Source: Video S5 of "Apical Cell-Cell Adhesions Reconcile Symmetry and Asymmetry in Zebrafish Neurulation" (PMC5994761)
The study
The authors follow proteins of apical cell junctions and apical polarity in the developing zebrafish neural tissue, which passes through neural plate, keel, rod and tube stages. They use immunostaining, electron microscopy, mutants, inhibitors and live imaging to ask how adhesions between neuroepithelial cells relate to tissue architecture.

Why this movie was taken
It is part of the live description of two tagged junction proteins in otherwise normal embryos. The double transgenic embryo, Tg(HSP70:N-Cadwt-GFP)pt137/Tg(HSP70:ZO-1.1-mCherry)pt117b, carries both fusion proteins under a heat-shock promoter. Only the ZO-1-mCherry channel is shown (red; ZO-1 is a tight junction protein); companion movies show N-Cad-GFP and both channels together. Single panel, hindbrain rhombomeres 5 and 6, between the 8-somite and 14-somite stages. One frame per minute; the printed clock runs from 00:00 to 299:00 (minutes:seconds). Field 105 x 105 µm. The text available does not state the image orientation or whether frames are projections.

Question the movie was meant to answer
How is ZO-1-mCherry distributed in the tissue over this period, and do its signals move or change, and if so where and in what direction?

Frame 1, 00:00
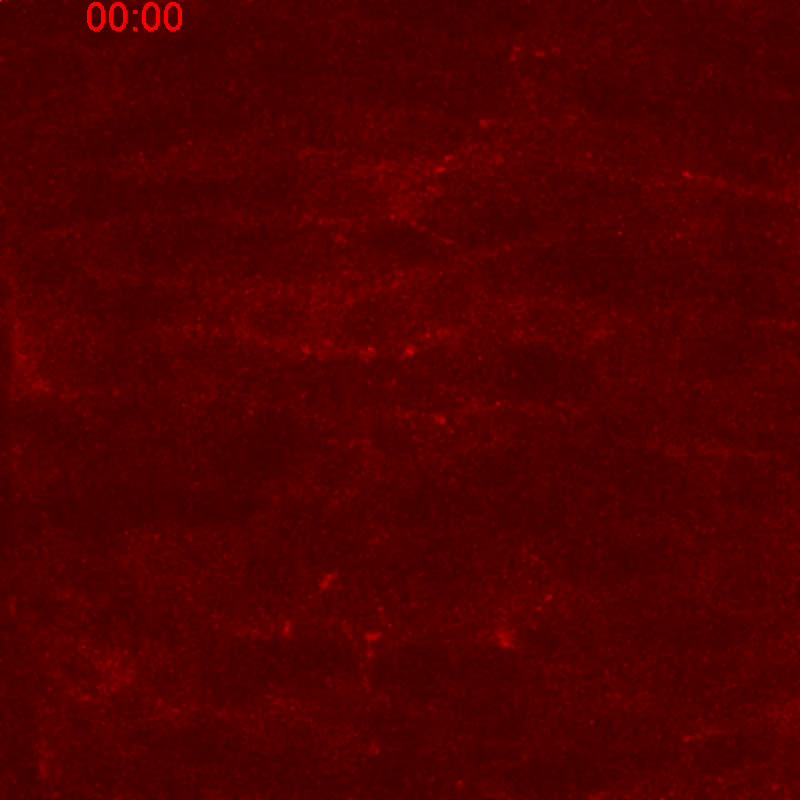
The hindbrain at rhombomeres 5 and 6 is at about the neural keel stage, a solid mass of neuroepithelial cells that has not yet opened a lumen. From other work, cells from the left and right sides converge, meet and interdigitate at the midline. Many then divide across it, and by the rod stage apical surfaces face each other there, with a lumen opening later. ZO-1 is a cytoplasmic scaffold that links junctional membrane proteins to actin, and in mature neuroepithelium it lines the apical junctional belts. The tagged protein should therefore report where junctional complexes assemble, and the movie asks whether they form in place at the future apical midline or form elsewhere and move there.

At this moment ZO-1-mCherry shows no organised apical surface. Most of it is a weak, diffuse haze, with sparse puncta and short, broken streaks at several separate levels of the tissue, including a small row near the centre and isolated clusters well away from it. These foci are probably small, immature adhesions between cells, though vesicles or aggregates of overexpressed protein remain possible. The faintness says little about expression level, because this opening frame is dim in the companion N-Cad movie too. No single continuous line marks a midline, and one frame cannot show whether any focus is moving.

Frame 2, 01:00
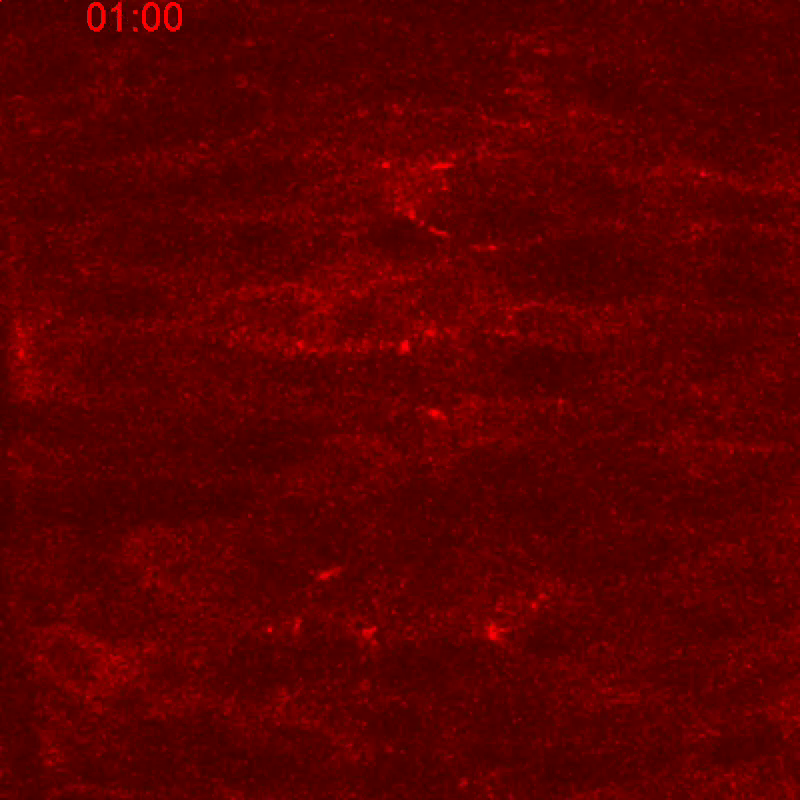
The neuroepithelium keeps most of its ZO-1 foci over this minute, which suggests the scaffold sits in assemblies anchored at particular cell contacts rather than in fast-moving vesicles. The lone focus below the central row, the oblique streak above it and the clusters farther from it can all be matched to the previous frame. That persistence modestly favours immature junctions, although stable aggregates would also stay put.

Several foci on both sides of the central row have shifted the same way by about a micrometre or less. A shared step like this is better explained by the tissue or embryo moving as a whole than by junctions travelling within cells. The oblique streak looks crisper, while one spot in the central row has faded. Because the haze also brightened across the field, faster than new protein would probably accumulate, a small focus or exposure change could explain both. No directed movement toward a midline, and no continuous apical line, is evident yet.

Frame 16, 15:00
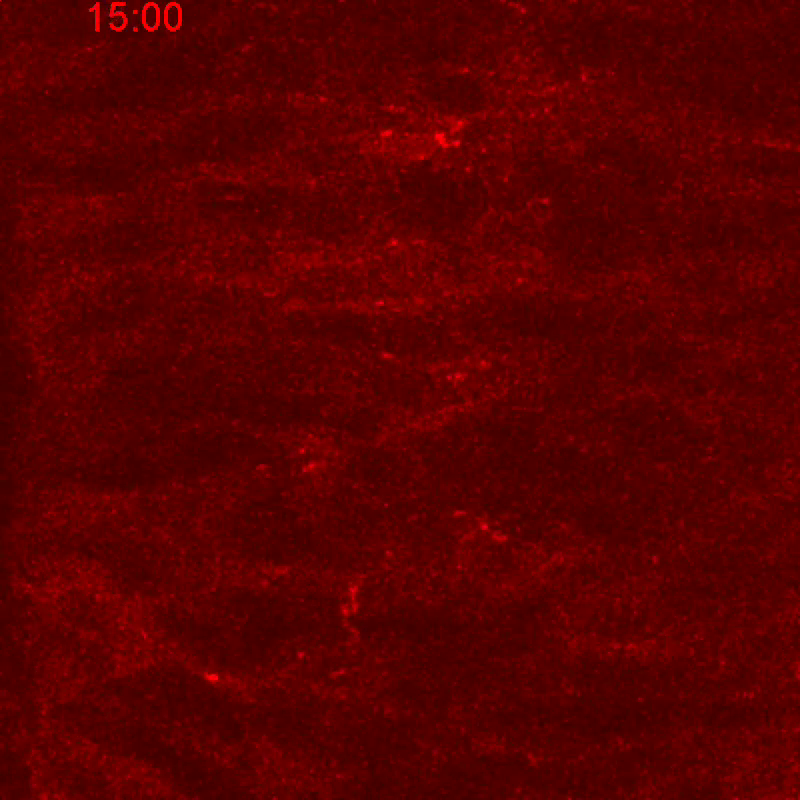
The neuroepithelium is remodelling its ZO-1 assemblies within minutes while the tissue drifts as a whole. The upper cluster, the central row and the strand-like cluster on the far side of the row all shift the same way by roughly 3–5 µm. That favours bulk movement, and nothing yet converges on a midline.

Within this drift, the assemblies diverge. The upper streaks and their hazy patch draw together into a compact, brighter focus, probably as small junctional patches coalesce or their shared contact shrinks. The oblique streak below them is lost by about six minutes, and the central row fades to a faint line. By eight to ten minutes new foci appear beyond the row, including a short oblique streak that outlasts an older bright spot nearby. The strand-like cluster persists and lengthens.

This turnover weakens the earlier case for stably anchored assemblies and also argues against inert aggregates. It fits immature adhesions being assembled and dismantled, although cells moving through the focal plane could mimic some gains and losses.

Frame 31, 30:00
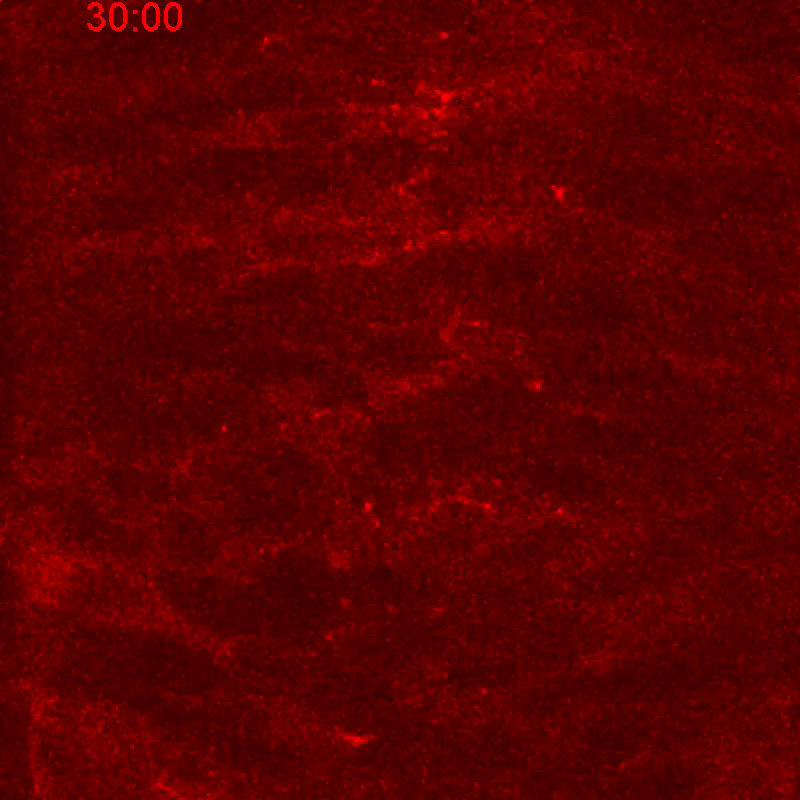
The neuroepithelium keeps recycling its ZO-1 assemblies without yet building a continuous apical surface. The upper cluster stays compact until about 25:00, then splits into smaller pieces by 30:00. The lower strand condenses by about 20:00 and then fades, so coalescence here is reversible rather than steady maturation. New foci appear, including a broken arc between these two sites by 28:00 and an isolated spot to one side. Probably small adhesions form, merge and disassemble as neighbours change, though focal shifts could contribute.

Near the centre, the faint line extends and sharpens between 22:00 and 30:00, following the elongated cells and therefore probably marking a long contact between their sides.

A correction: many foci fall in a loose central band crossing the elongated cells, so if those cells point mediolaterally, clusters I called distant from the central row may lie along the prospective midline. The upper cluster and the line again shift together by about 5–6 µm, mostly along this band, consistent with tissue drift rather than convergence on the midline.

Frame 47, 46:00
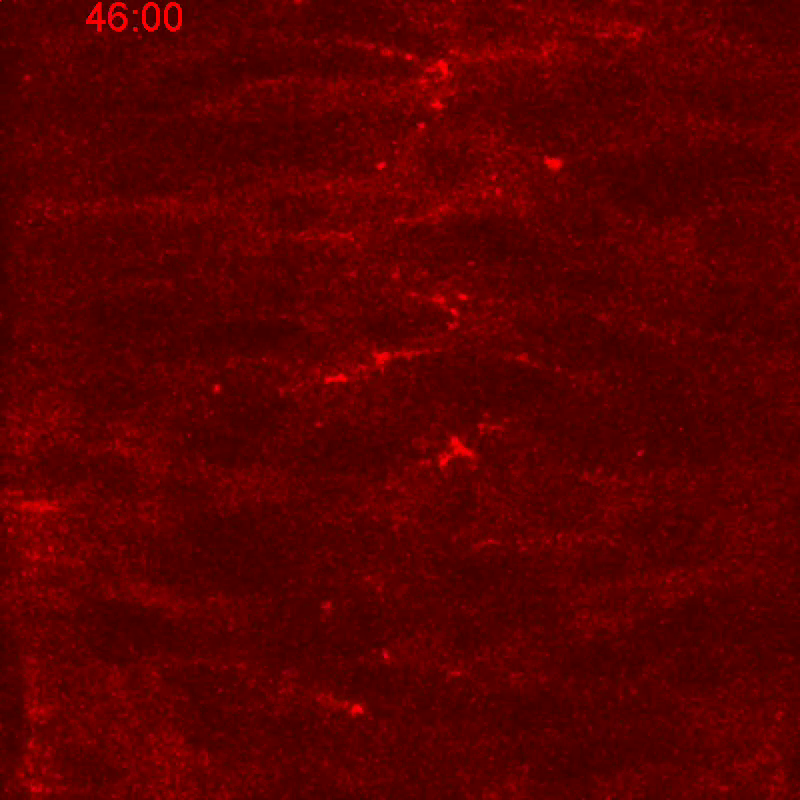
The neuroepithelium is now concentrating ZO-1 into fewer, brighter assemblies. The broken arc contracts into an irregular, branched focus by about 41:00 and holds to 46:00 while still changing shape. Probably small junctional patches coalesce, or the cell contact beneath them shrinks, though a focal shift could add brightness. After re-compacting, the upper cluster strings out from about 41:00 into a row of puncta running across the elongated cells. Such a row could mark where opposing cell ends meet, an early patch of apical midline.

Between these sites, an oblique streak following the cells' long axis strengthens, especially from 43:00. Its two bright stretches close up as the outer one shifts 1–2 µm toward the central band. This is a first, tentative hint of ZO-1 moving along a lateral contact; local assembly could also fill the gap. The earlier long line fragments, so not every contact matures.

Several separate foci share a drift of roughly 4 µm along the band, which is not directed junction transport.

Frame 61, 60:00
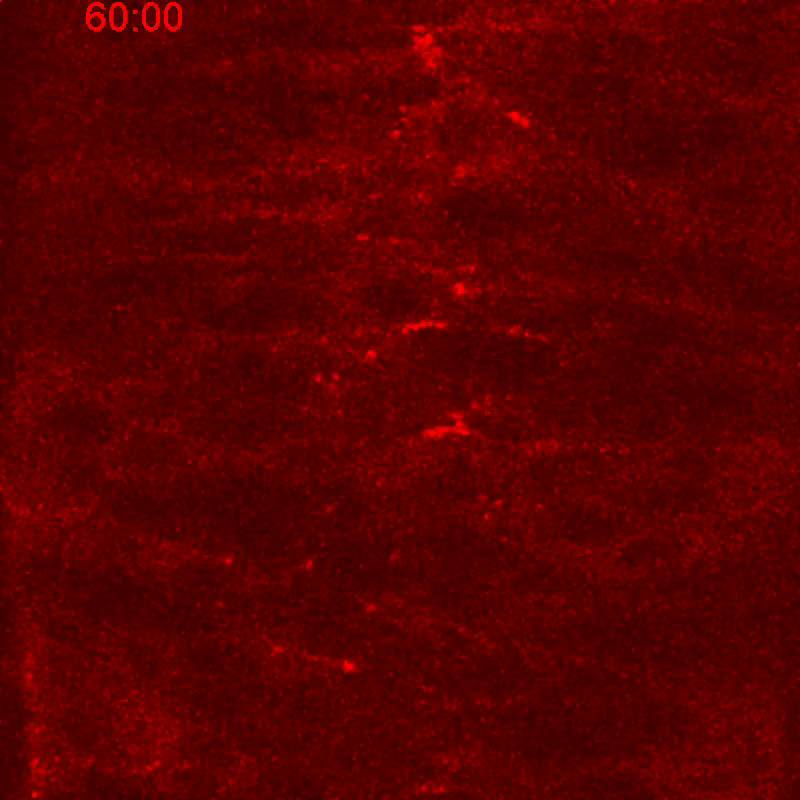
The neuroepithelium now gives its best evidence so far that ZO-1 assemblies travel toward the central band, and from both sides. Along the oblique lateral contact, the ZO-1 stretches shift inward by roughly 3–5 µm over 14 minutes, against a slight tissue drift the other way. The inner stretch brightens near the band while the outer part breaks into puncta. On the opposite side, an isolated focus holds its distance until about 51:00, then closes on the band by about 3–4 µm and elongates by 60:00. These opposed movements cannot be simple drift. Junctional patches are probably carried along cell sides by actomyosin flow or pulled by shrinking contacts, though moving cell ends could also carry them.

At the band, the bent line condenses into a spot by 58:00, and the branched focus persists but flattens. The upper row recompacts, so it was not yet a stable apical front. Lower foci drift about twice as far along the band as the branched focus, so the tissue is also deforming.

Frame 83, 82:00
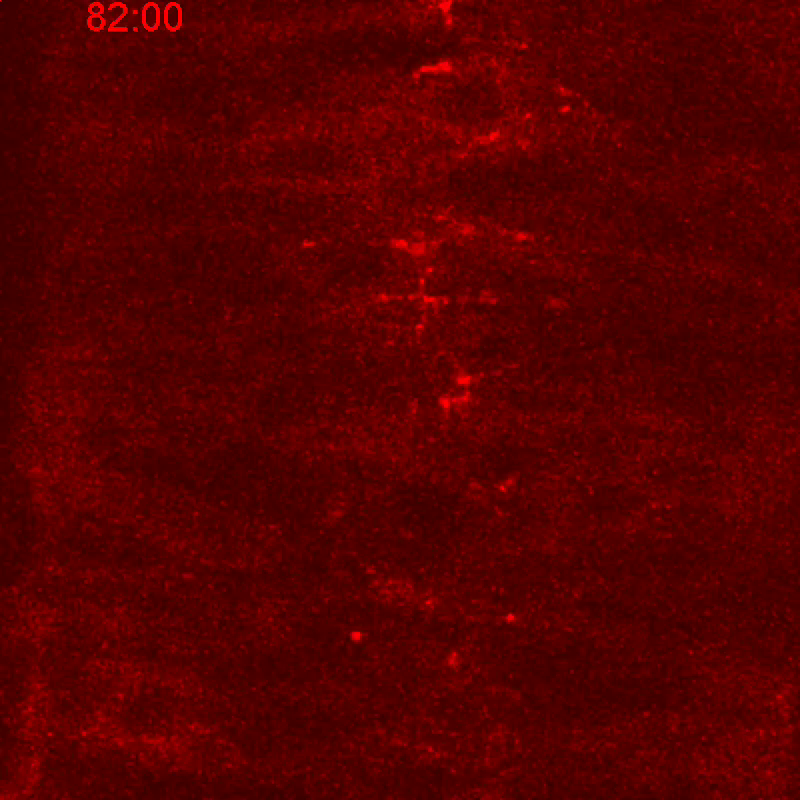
The neuroepithelium keeps drawing ZO-1 toward the central band, and some of it is now lining up along the band. On one flank of the lateral contact, its outer stretch closes inward by about 5 µm by 67:00 while the inner stretch stays put. On the other flank, oblique puncta advance by a similar distance by about 78:00. At 82:00 a short row of puncta crosses this contact along the band, possibly a nascent front between opposing cell ends, though it is too new to count as stable.

The branched focus, transverse at first, compacts and then extends along the band into two linked spots by 78:00–82:00. Probably junctions between cell sides are being remodelled into end-to-end contacts, perhaps by actomyosin tension.

Transport is not uniform: one streak moves outward by about 3–4 µm between 71:00 and 78:00, and the lower tissue retains scattered foci. Moving cell ends or focal changes could contribute. The common drift of about 4 µm along the band does not explain the opposed inward shifts.

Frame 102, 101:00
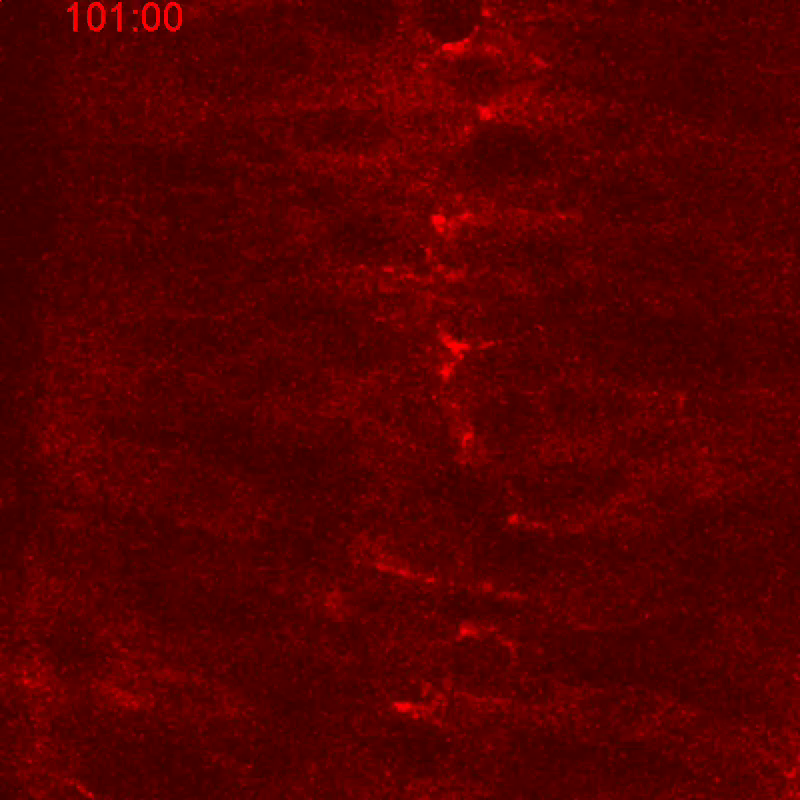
The neuroepithelium is narrowing its ZO-1 into a discontinuous file along the central band, probably an early apical midline, and a cell division helps to fill one gap. The branched focus persists, fuses into one Y-shaped assembly and keeps a thin tail along a lateral contact, as expected if cell-side junctions feed it. Below it, an isolated focus shifts about 5 µm inward, mostly before 92:00, then stays at the band. The companion N-Cad movie of the same embryo outlines a cell about 12 µm across that rounds up between these two foci and divides across the band at 98:00–99:00. From 99:00 ZO-1 appears along the new boundary between the daughters, and by 101:00 it bridges much of the gap. That looks like junctions gathering or assembling at a division interface rather than slow axial transport.

Above, the short row seen at 82:00 blurs by 88:00, so it was not yet a stable front. Puncta return there from about 95:00, and by 101:00 a compact focus sits above them, while outlying foci have faded. This looks like dismantling and rebuilding as well as transport, although focal shifts could contribute.

The lower tissue lags: a broken line forms along the cells from about 92:00, and one round focus fades. The branched focus drifts roughly 4 µm along the band, which cannot account for the inward shift.

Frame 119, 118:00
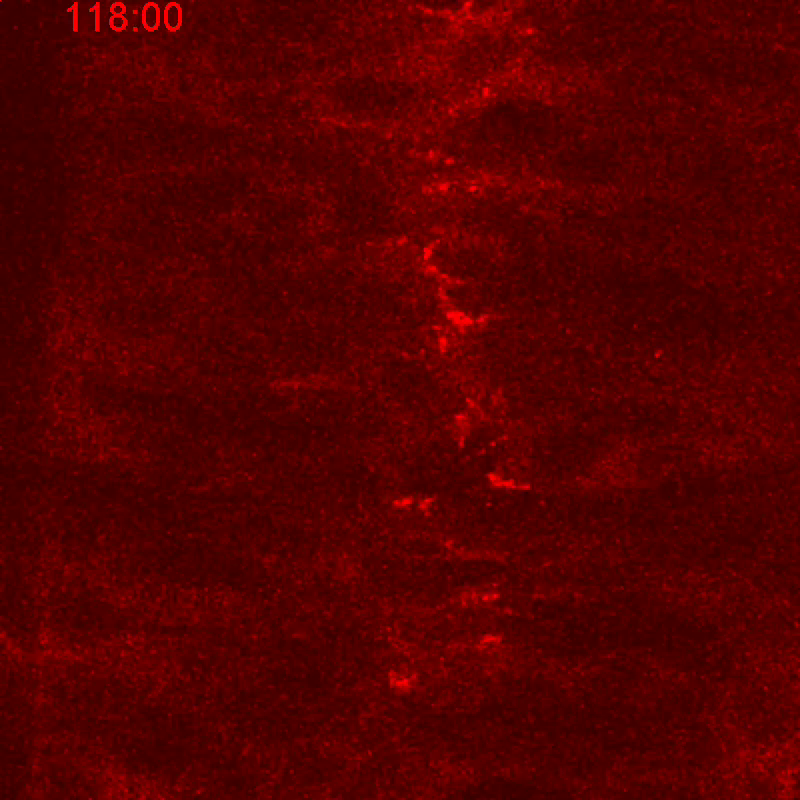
The neuroepithelium is joining separate ZO-1 patches into a longer midline file. Above the branched focus, scattered puncta link down to it, forming an almost continuous, zigzag chain about 13 µm long by 118:00. Such a zigzag would fit interlocking left and right cell ends, with new assembly as well as transport filling the gaps.

Lower down, lateral contacts on opposite sides send ZO-1 inward at nearly the same level. One streak's inner tip advances about 3 µm, mostly between 104:00 and 112:00, then holds and turns slightly along the band. Its opposite partner moves inward about 2–3 µm after 110:00. The broken lateral line loses its outer part but keeps its inner piece, so selective disassembly may also help to centre the signal.

Maturation remains uneven: the compact upper focus breaks into puncta by 118:00, and the lowest outlying focus does not move inward. The shared drift of 3–5 µm runs along the band, so it cannot explain the opposed approaches.

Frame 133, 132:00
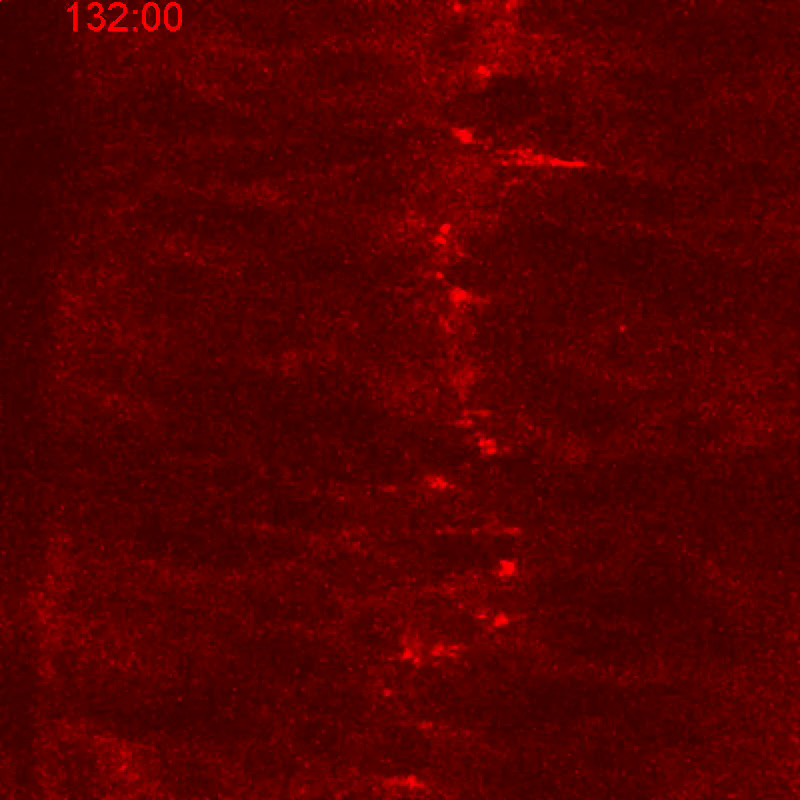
The neuroepithelium is drawing ZO-1 inward from opposite flanks more clearly. The facing pair closes its gap between inner edges from roughly 7 to 4 µm: one focus moves inward about 3 µm, while the other trims its outer tail and compacts at the band. A faint strand briefly spans them near 127:00, possibly a thin contact between their cells. The two keep slightly different axial levels, so they have not yet merged. Loss of the outer tail could reflect contraction or local disassembly.

Along the midline file, the zigzag chain breaks back into aligned puncta and the branched focus rounds up, so position is now steadier than continuity. Lower down, the lagging outlying focus finally extends about 5 µm inward, whereas two neighbours brighten or compact without centring.

Transport is not the only process: on one flank above, a lateral contact faint at 118:00 brightens after 127:00 into a streak about 12 µm long, with no clear inward movement yet. Probably ZO-1 is being recruited there, although the contact may have come into focus. The shared 3–4 µm axial drift continues.

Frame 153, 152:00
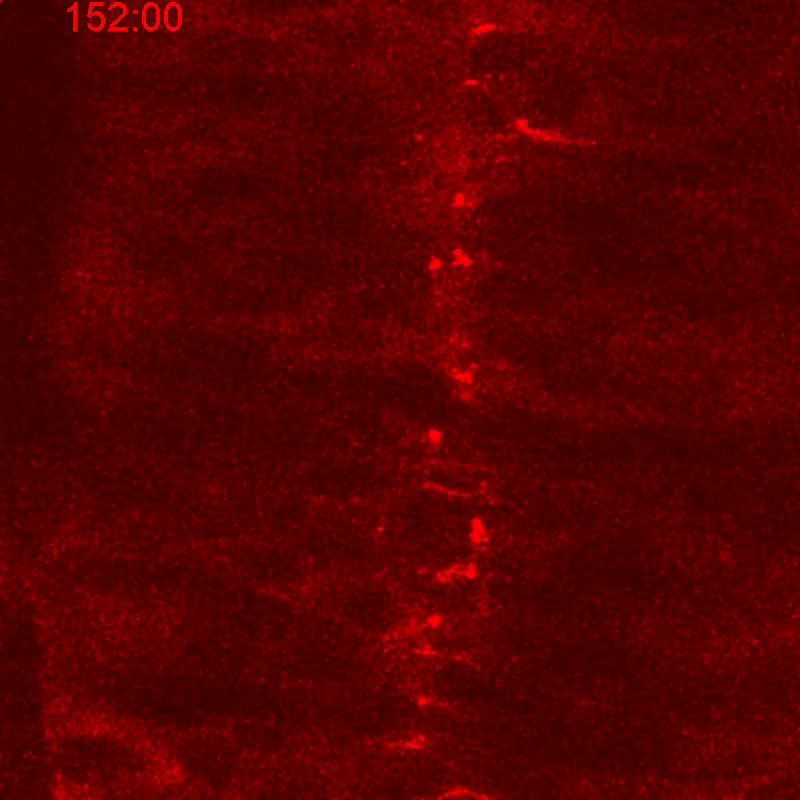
The neuroepithelium is trimming ZO-1 from lateral contacts and tightening its midline file, while one cell beside the file rounds up. The clearest case is the line between the facing foci: at 142:00 it has a bright inner stretch of about 12–13 µm and a faint, broken outer part reaching about 30 µm from the band. The inner stretch shortens slowly to about 9–10 µm by 152:00, its end holding at the band, while the outer fragments dim and their far tip draws in by about 7 µm. Inward transport, contact shrinkage and outer disassembly could all contribute. The upper lateral streak supports transport: its brightest part shifts about 4 µm toward the band, mainly after 145:00, but its tail remains.

Below the line, an outlying focus moves about 4 µm inward, whereas a focus on the opposite side does not match it, so sideways drift cannot explain it. Around 142:00 the moving focus joins a transverse streak in an L. The companion N-Cad movie shows what this frames: from about 144:00 a cell about 12 µm across rounds up there, with the line over its top and the L along its lower and midline-facing borders. ZO-1 junctions therefore stay with a cell that is probably entering mitosis. The file is straighter but still discontinuous, and the branched focus has split. The shared axial drift is about 4–5 µm.

